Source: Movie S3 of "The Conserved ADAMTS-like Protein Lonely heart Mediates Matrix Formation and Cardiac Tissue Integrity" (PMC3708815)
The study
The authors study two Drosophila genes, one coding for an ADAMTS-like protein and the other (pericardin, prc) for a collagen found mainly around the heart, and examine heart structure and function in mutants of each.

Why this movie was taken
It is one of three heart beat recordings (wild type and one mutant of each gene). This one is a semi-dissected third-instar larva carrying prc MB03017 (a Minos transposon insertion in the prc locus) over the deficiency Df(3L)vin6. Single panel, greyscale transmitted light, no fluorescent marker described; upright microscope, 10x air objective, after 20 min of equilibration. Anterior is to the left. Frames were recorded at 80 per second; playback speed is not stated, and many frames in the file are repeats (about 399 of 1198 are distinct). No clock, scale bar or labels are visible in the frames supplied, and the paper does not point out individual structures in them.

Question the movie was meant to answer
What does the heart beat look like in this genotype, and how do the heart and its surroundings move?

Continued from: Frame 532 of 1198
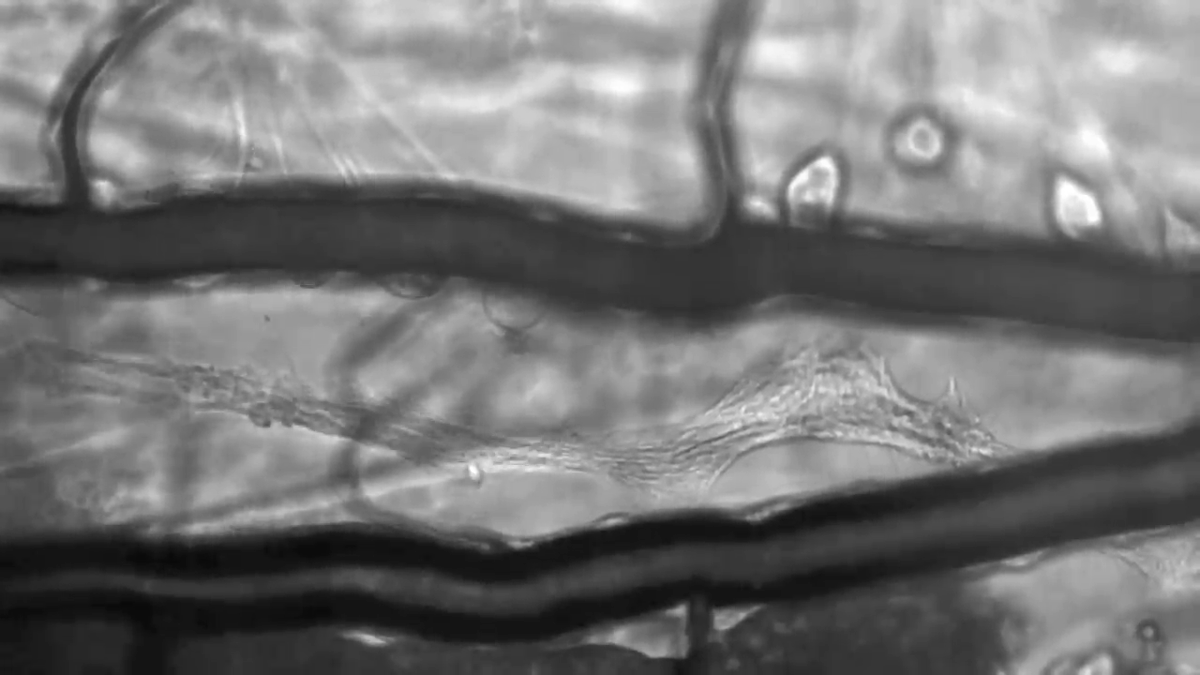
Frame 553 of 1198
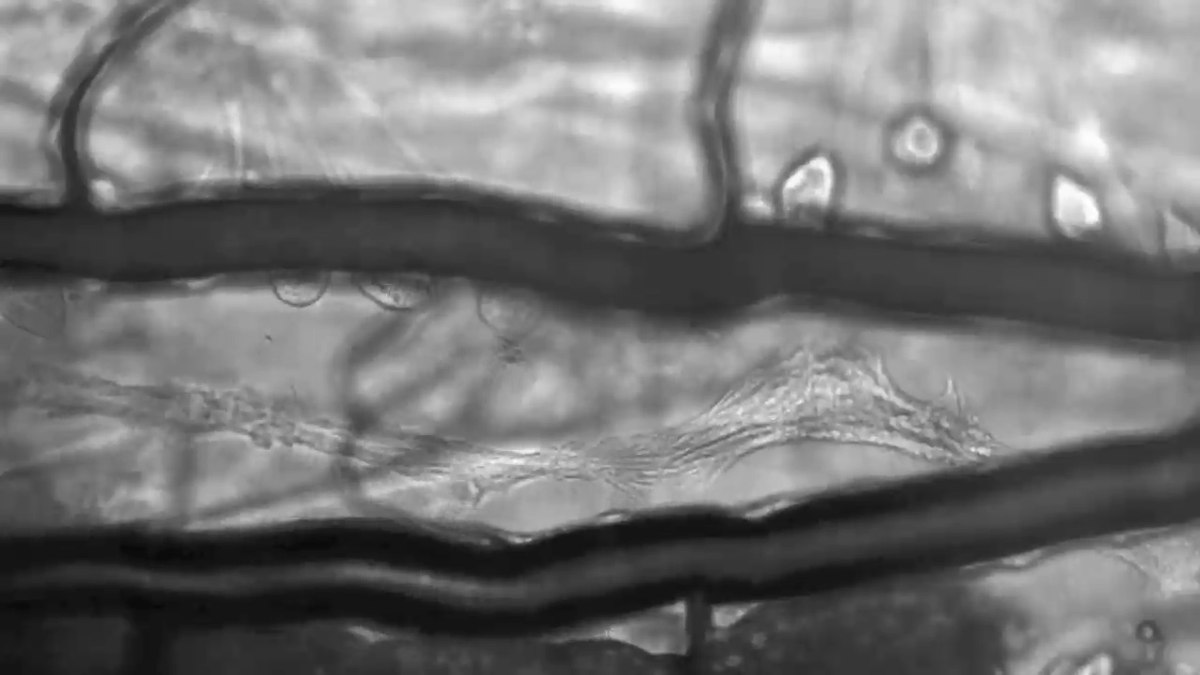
The heart's surroundings now take a sideways stroke with almost no lengthwise pull: they load quickly, hold, and begin to release. The far-trunk row slides out from beneath its trunk, edging slightly anteriorly, while the cord and a nearby granule shift together toward the near trunk, which bows inward to meet them. Because the two sides converge, tissue drift is unlikely; muscle is probably drawing them together through residual matrix or alary fibres. After a brief plateau, the cord, row and trunk all start back.

The granule barely moves along the axis, which supports separate lengthwise and transverse loads, though one displaced heart pulling at a changing angle could produce both. As the sideways load returns, the cord's compact bundle loosens and frays, while its posterior sheet stays put. Row cells sharpen as fibres beyond the far trunk fade, so some movement is probably in depth. I still see no lumen closing; weak Pericardin-dependent bracing could permit this swing.

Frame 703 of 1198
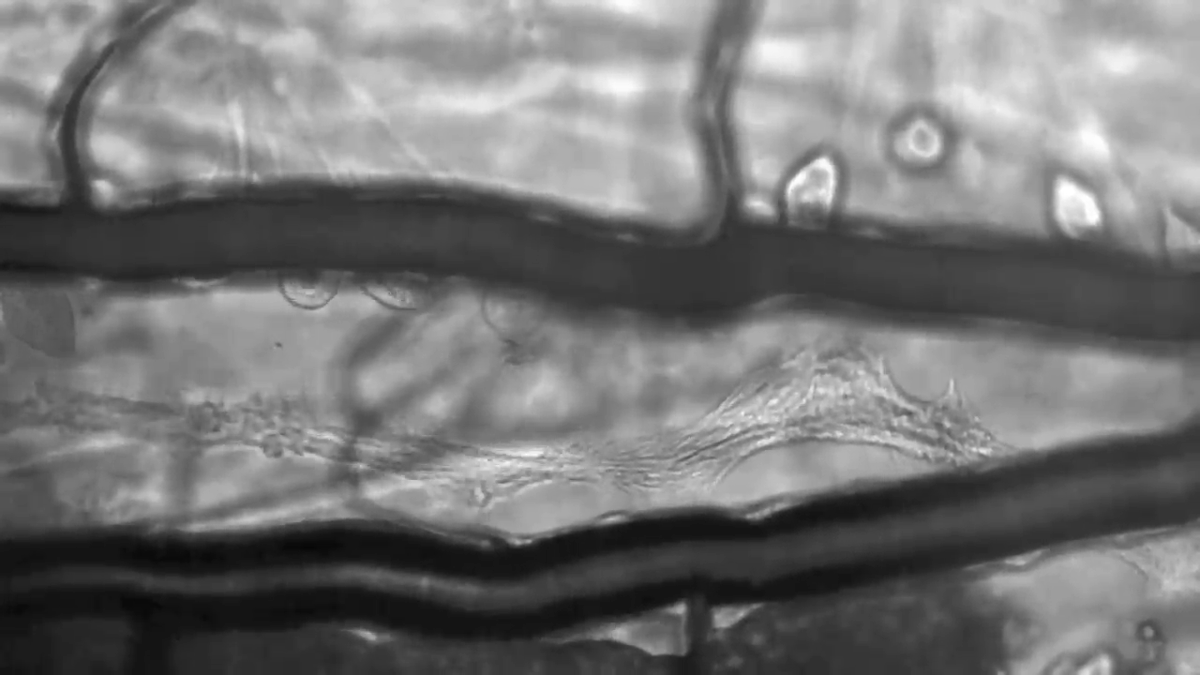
The heart's surroundings go through repeated slow, mainly sideways strokes, still with no beat: they release, load weakly, release, load strongly near frame 681, recoil, and are now loading once more. The far-trunk row, granule and cord swing together by similar distances toward the near trunk, while that trunk bows slightly inward. The pull therefore probably converges between cord and near trunk, perhaps through alary fibres or body-wall muscle out of focus. Cells beyond the far trunk edge anteriorly with each load and return with release, so coupling persists there, though weakly.

The gaps between these strokes are uneven, unlike the almost constant intervals of the posterior jerks, and each stroke builds and fades more gradually. That makes them poor candidates for the heartbeat. Between strokes the tissue returns to almost the same place, as elastic attachments would allow.

The cord loosens under load and regroups on release, its posterior sheet nearly fixed, which fits a resting cord stretched from outside. No lumen closes. Reduced Pericardin could weaken this sideways restraint; in the wild-type recording the heart and its pericardial cells move mostly across the tube and keep their places along it.

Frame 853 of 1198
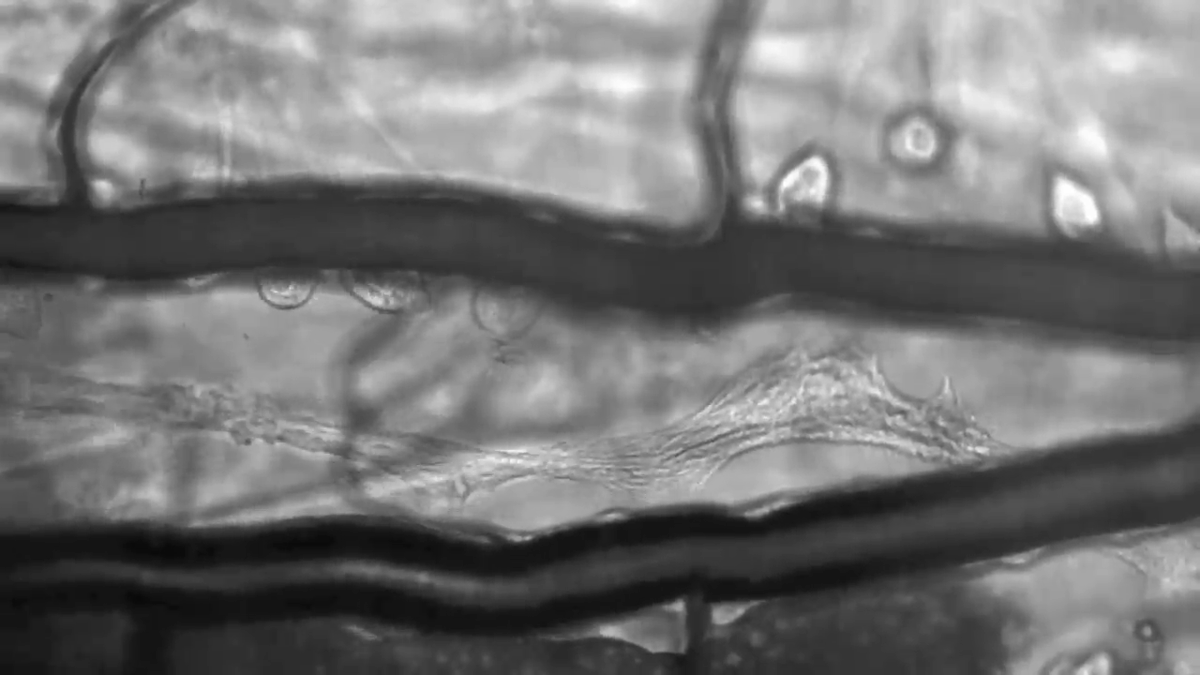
The heart's surroundings take three more slow strokes without a beat. The one that was loading peaks near frame 713 and releases; a stronger one builds gradually to a peak near 771 and recoils, quickly at first and then slowly; after a rest, a third peaks near 847 and has begun to ease in the current frame. In the strongest stroke the far-trunk row emerges furthest, the cord frays and sags, and the near trunk bows inward. In the newest one the granule and the granular part of the cord advance further along the axis, while the row emerges rather less.

The cord's response fits these load directions: its strands spread under the transverse pull but run straighter and closer together under the more lengthwise one. The posterior sheet barely follows, and cells beyond the far trunk move forward only slightly.

The changing direction and uneven timing suggest more than one muscle, probably body wall, alary fibres or gut, acting on the resting heart, though one source pulling at varying angles is possible. No lumen closes. Reduced Pericardin may leave this direction poorly constrained.

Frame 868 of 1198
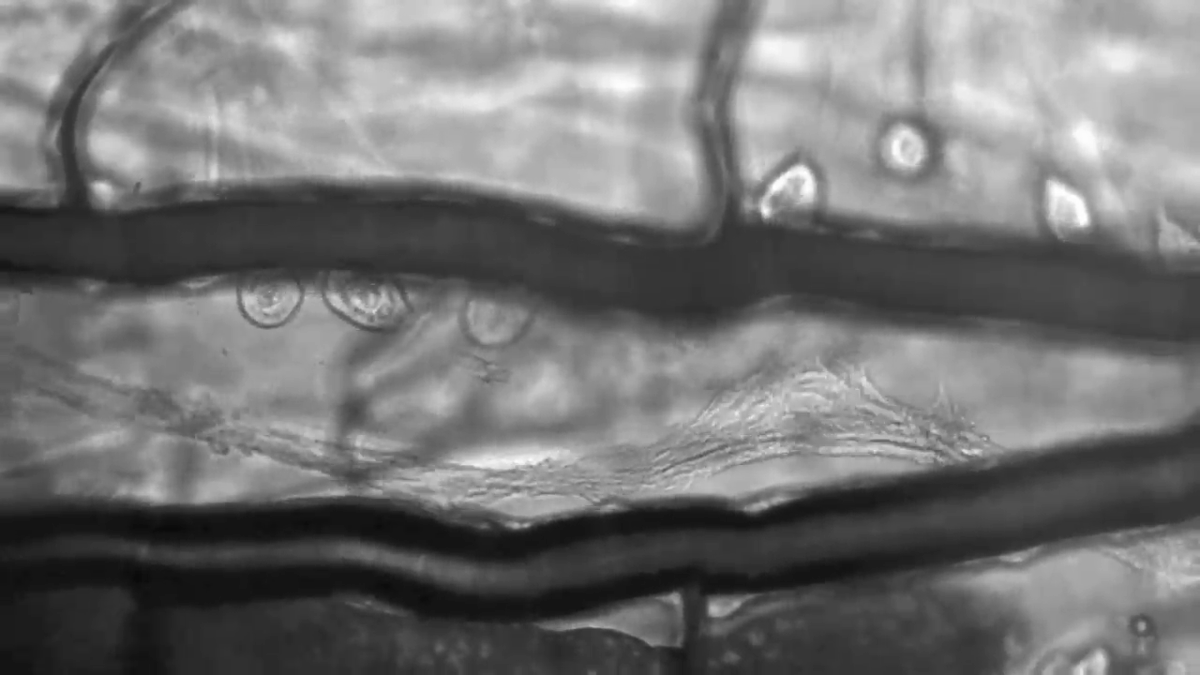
The pull on the heart's surroundings builds again and turns as it does so: it begins as a combined forward and inward stroke, then becomes mainly sideways. After a slow start, the far-trunk row, granule and granular part of the cord surge anteriorly toward the near trunk. Their forward travel then stops, with a slight return in the current frame, while the row stays fully exposed and the near trunk continues bowing inward. Two muscles activated in sequence, or one whose pull rotates, would both fit. The stroke runs opposite to the posterior jerks that mark the beat and takes longer, so it is probably not a contraction of the heart itself.

The anterior cells beyond the far trunk advance almost as far as the row and also shift toward the midline, so my description of weak coupling there was too general. The posterior sheet flattens and its strands loosen while its end holds, as if the resting cord transmits load to a nearly fixed anchor. I see no lumen closing; impaired Pericardin could leave this path poorly guided.

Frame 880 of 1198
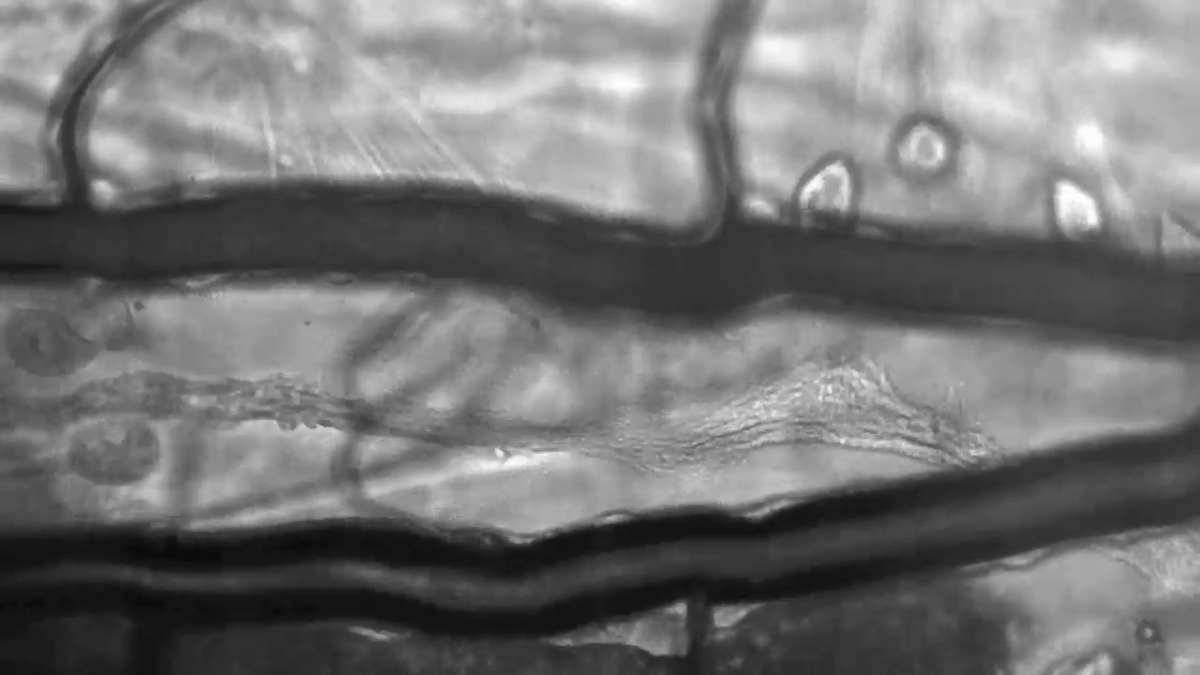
The heart beats again after a pause of about 650 frames. From the forward, inward position, the tissue is flung posteriorly within a few frames: pericardial-like cells from beyond the anterior edge sweep in beside the cord, the cord swings across toward the far trunk, and the cells beyond that trunk jump posteriorly by about a cell width. After a brief hold the tissue starts to relax forward. The outer cells edge back while the large cell beside the cord is still travelling posteriorly, again suggesting delayed transmission through compliant links.

The stroke has the same size and shape as the early beats, so the heart had stopped and restarted rather than losing strength. The cord arches sideways this time, probably because it contracts from a displaced starting position, and the posterior sheet shortens and thickens into folds. Contraction and folding of neighbouring slack strands could both contribute to that bunching. On relaxation the arch flattens and the sheet fans out. The near trunk is bowed furthest inward just before and during the jerk, then eases outward.

No lumen opens or closes; weak Pericardin-dependent bracing could permit such wide swings, but dissection could contribute.

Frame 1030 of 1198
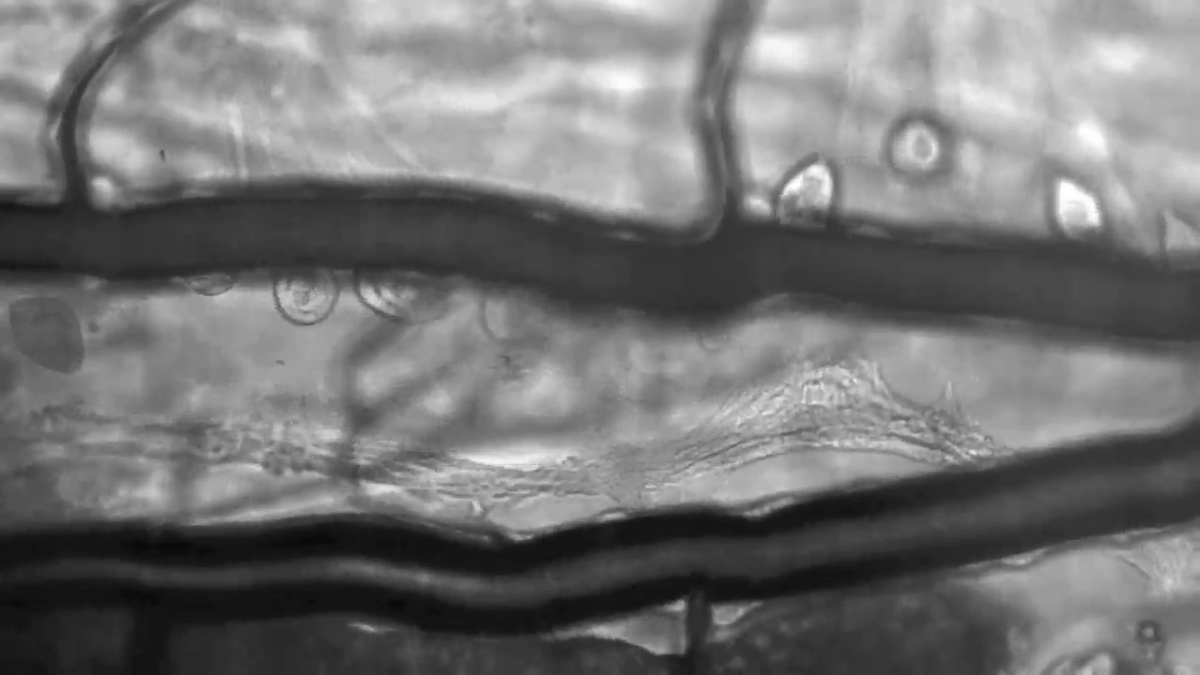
The heart has resumed a regular beat. Three more posterior jerks follow, near frames 918, 961 and 1012, again 44 to 50 frames apart and about as large as the early ones. In each, large pericardial-like cells shoot posteriorly into view on both sides of the cord, the cord straightens and compacts, the posterior sheet shortens, and everything then relaxes forward along a decaying course. That interval matches the first bout, so the same pacemaker and conduction are probably working again after the arrest.

The slower forward and sideways movement continues between beats. It peaks weakly near frame 935 and more strongly in the current frame, with the far-trunk row emerging, the near trunk bowing inward and the cord spreading as it sags. It comes at no fixed delay after a jerk, so it is probably driven separately, by alary, body-wall or gut muscle, although late relaxation of the heart may add to it.

The outermost cells follow both movements, the most posterior least. No lumen closes in any of the three beats; impaired Pericardin could explain why contraction swings the tissue lengthwise instead of visibly narrowing a tube.

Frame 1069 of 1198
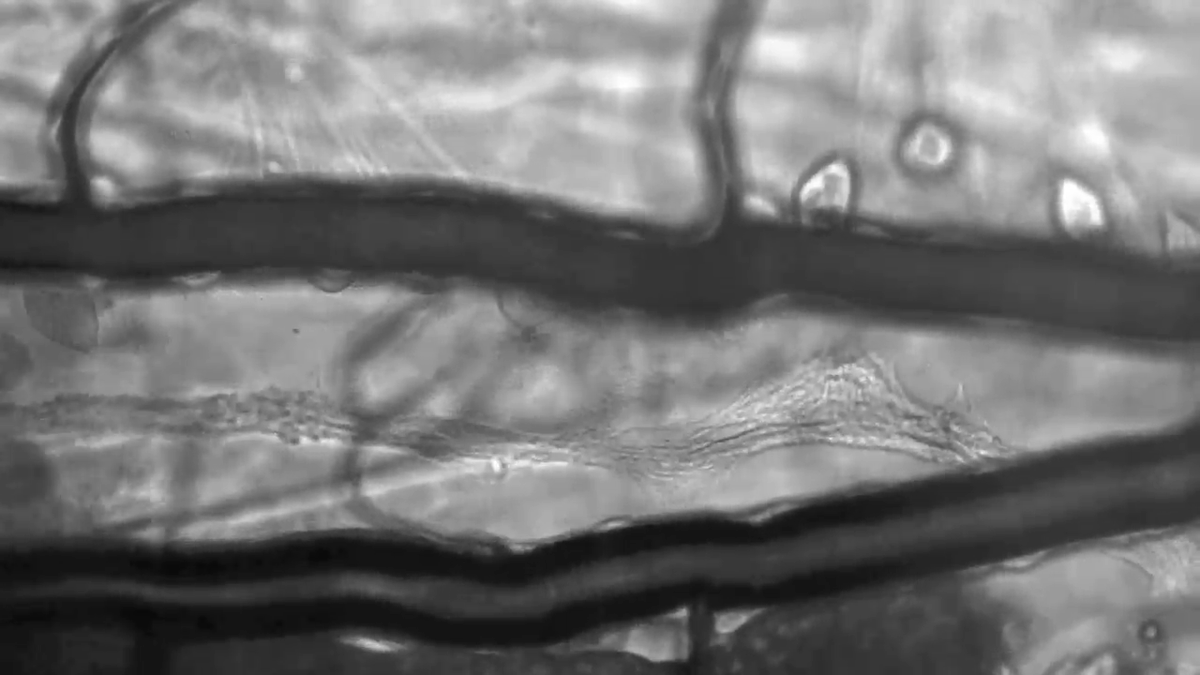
The heart beats once more between two slow movements. The sideways and forward load first peaks and relaxes: the far-trunk row slips beneath its trunk, the cord lifts off the near trunk, and the outer cells drift back. Only then, near frame 1056 and about 44 frames after the previous beat, does the tissue jerk posteriorly, bringing pericardial-like cells beside the cord. It holds briefly and relaxes forward, quickly and then slowly, to rest in the current frame, with the row mostly hidden.

This separates the two movements clearly. The slow load had already gone before the jerk began, so the jerk is not its recoil, and a fresh contraction is the likelier cause. The forward travel afterward is then mostly relaxation rather than a new pull.

During the jerk the cord's anterior part curves but stays narrow and taut, while its posterior sheet shortens into a thick, folded mass whose tip shifts only slightly. The outer cells follow by progressively less toward the posterior. No lumen closes; poor Pericardin-dependent bracing remains only a plausible cause of the long excursion.

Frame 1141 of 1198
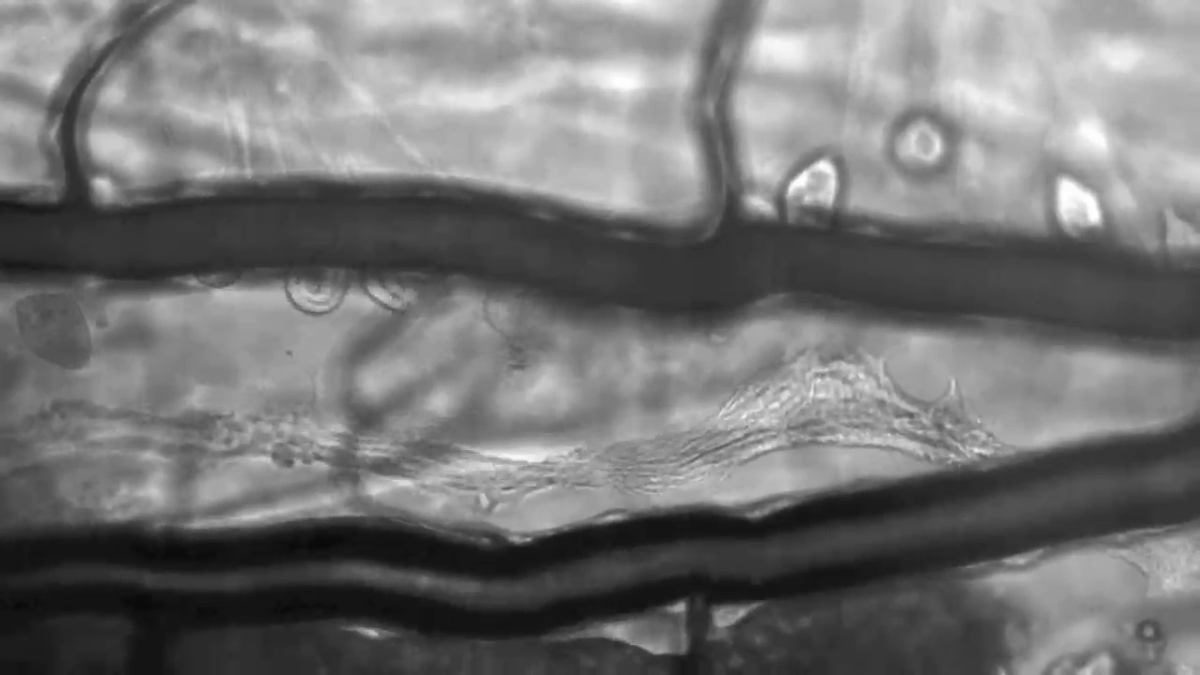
The heart pauses again: the next posterior jerk was due near frame 1100 and does not come. Its surroundings instead take two slow, mainly sideways strokes. After a slight further release, the first loads, peaks weakly near frame 1101 and recoils; after a rest, a stronger second one is rising in the current frame. Each time, the far-trunk row slides out from beneath its trunk while the granule and cord swing toward the near trunk, which bows inward. The large anterior cell stays in view, and the granule edges only slightly forward.

Slow strokes therefore continue when the beat drops out, as they did in the long pause, which supports a separate source such as alary, body-wall or gut muscle. Whether one missed beat is a skipped cycle or the start of another arrest cannot be told yet.

The cells beyond the far trunk edge anteriorly, least toward the posterior, so they remain coupled. The cord's strands spread under load, but its posterior end holds and no lumen closes. Reduced Pericardin could leave this sideways motion poorly restrained; in the wild-type recording the pericardial cells stay close beside the tube.

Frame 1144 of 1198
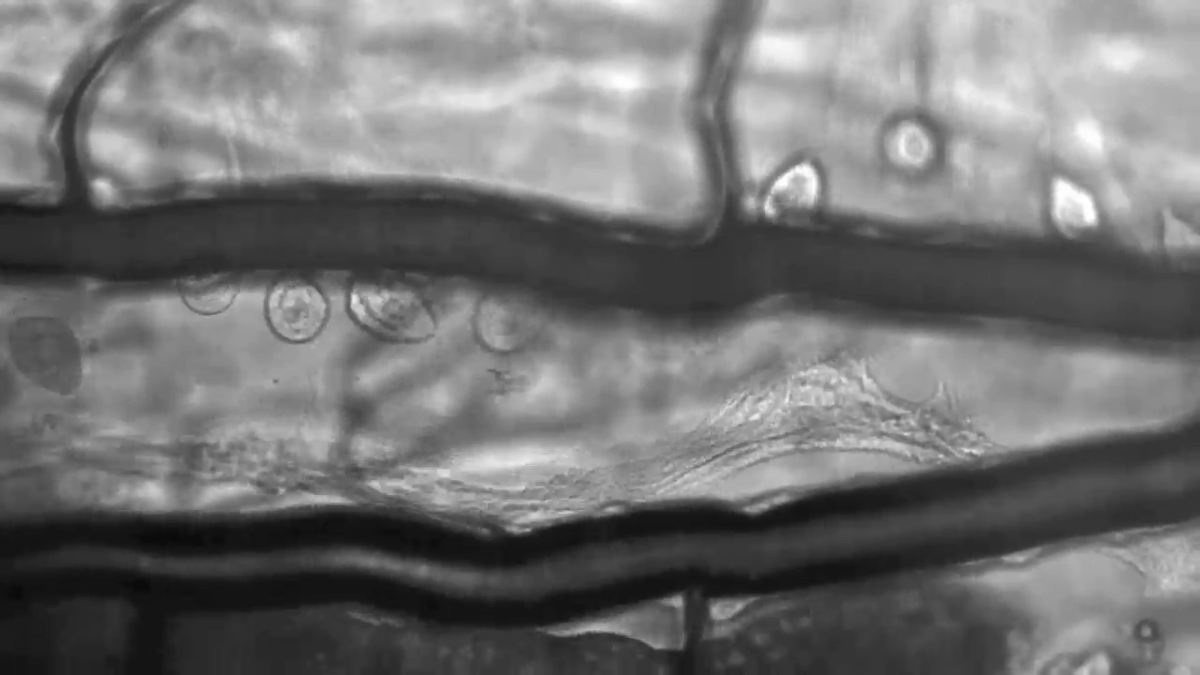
The sideways stroke that was loading at the last note is still building, and it now gains a clear anterior component. The far-trunk row slides further out, moving forward about as much as inward. The granule and cord swing mainly toward the near trunk, which bows inward slightly as the cord's strands spread against it. No plateau or recoil appears yet, and no posterior jerk interrupts the load.

Beyond the far trunk, the most anterior cell advances about as far as the row, mostly in the latter part of this interval, with smaller shifts posteriorly. The delay again suggests force passing through compliant tissue. Yet these lateral cells move further forward than the granule, so the axial pull is probably not centred on the cord; alary or body-wall muscle could contribute.

The sideways and forward loads are therefore hard to separate in this stroke. The row sharpens as the cord and outer fibres blur, suggesting movement in depth. No lumen closes, and weak Pericardin-dependent bracing remains only plausible.

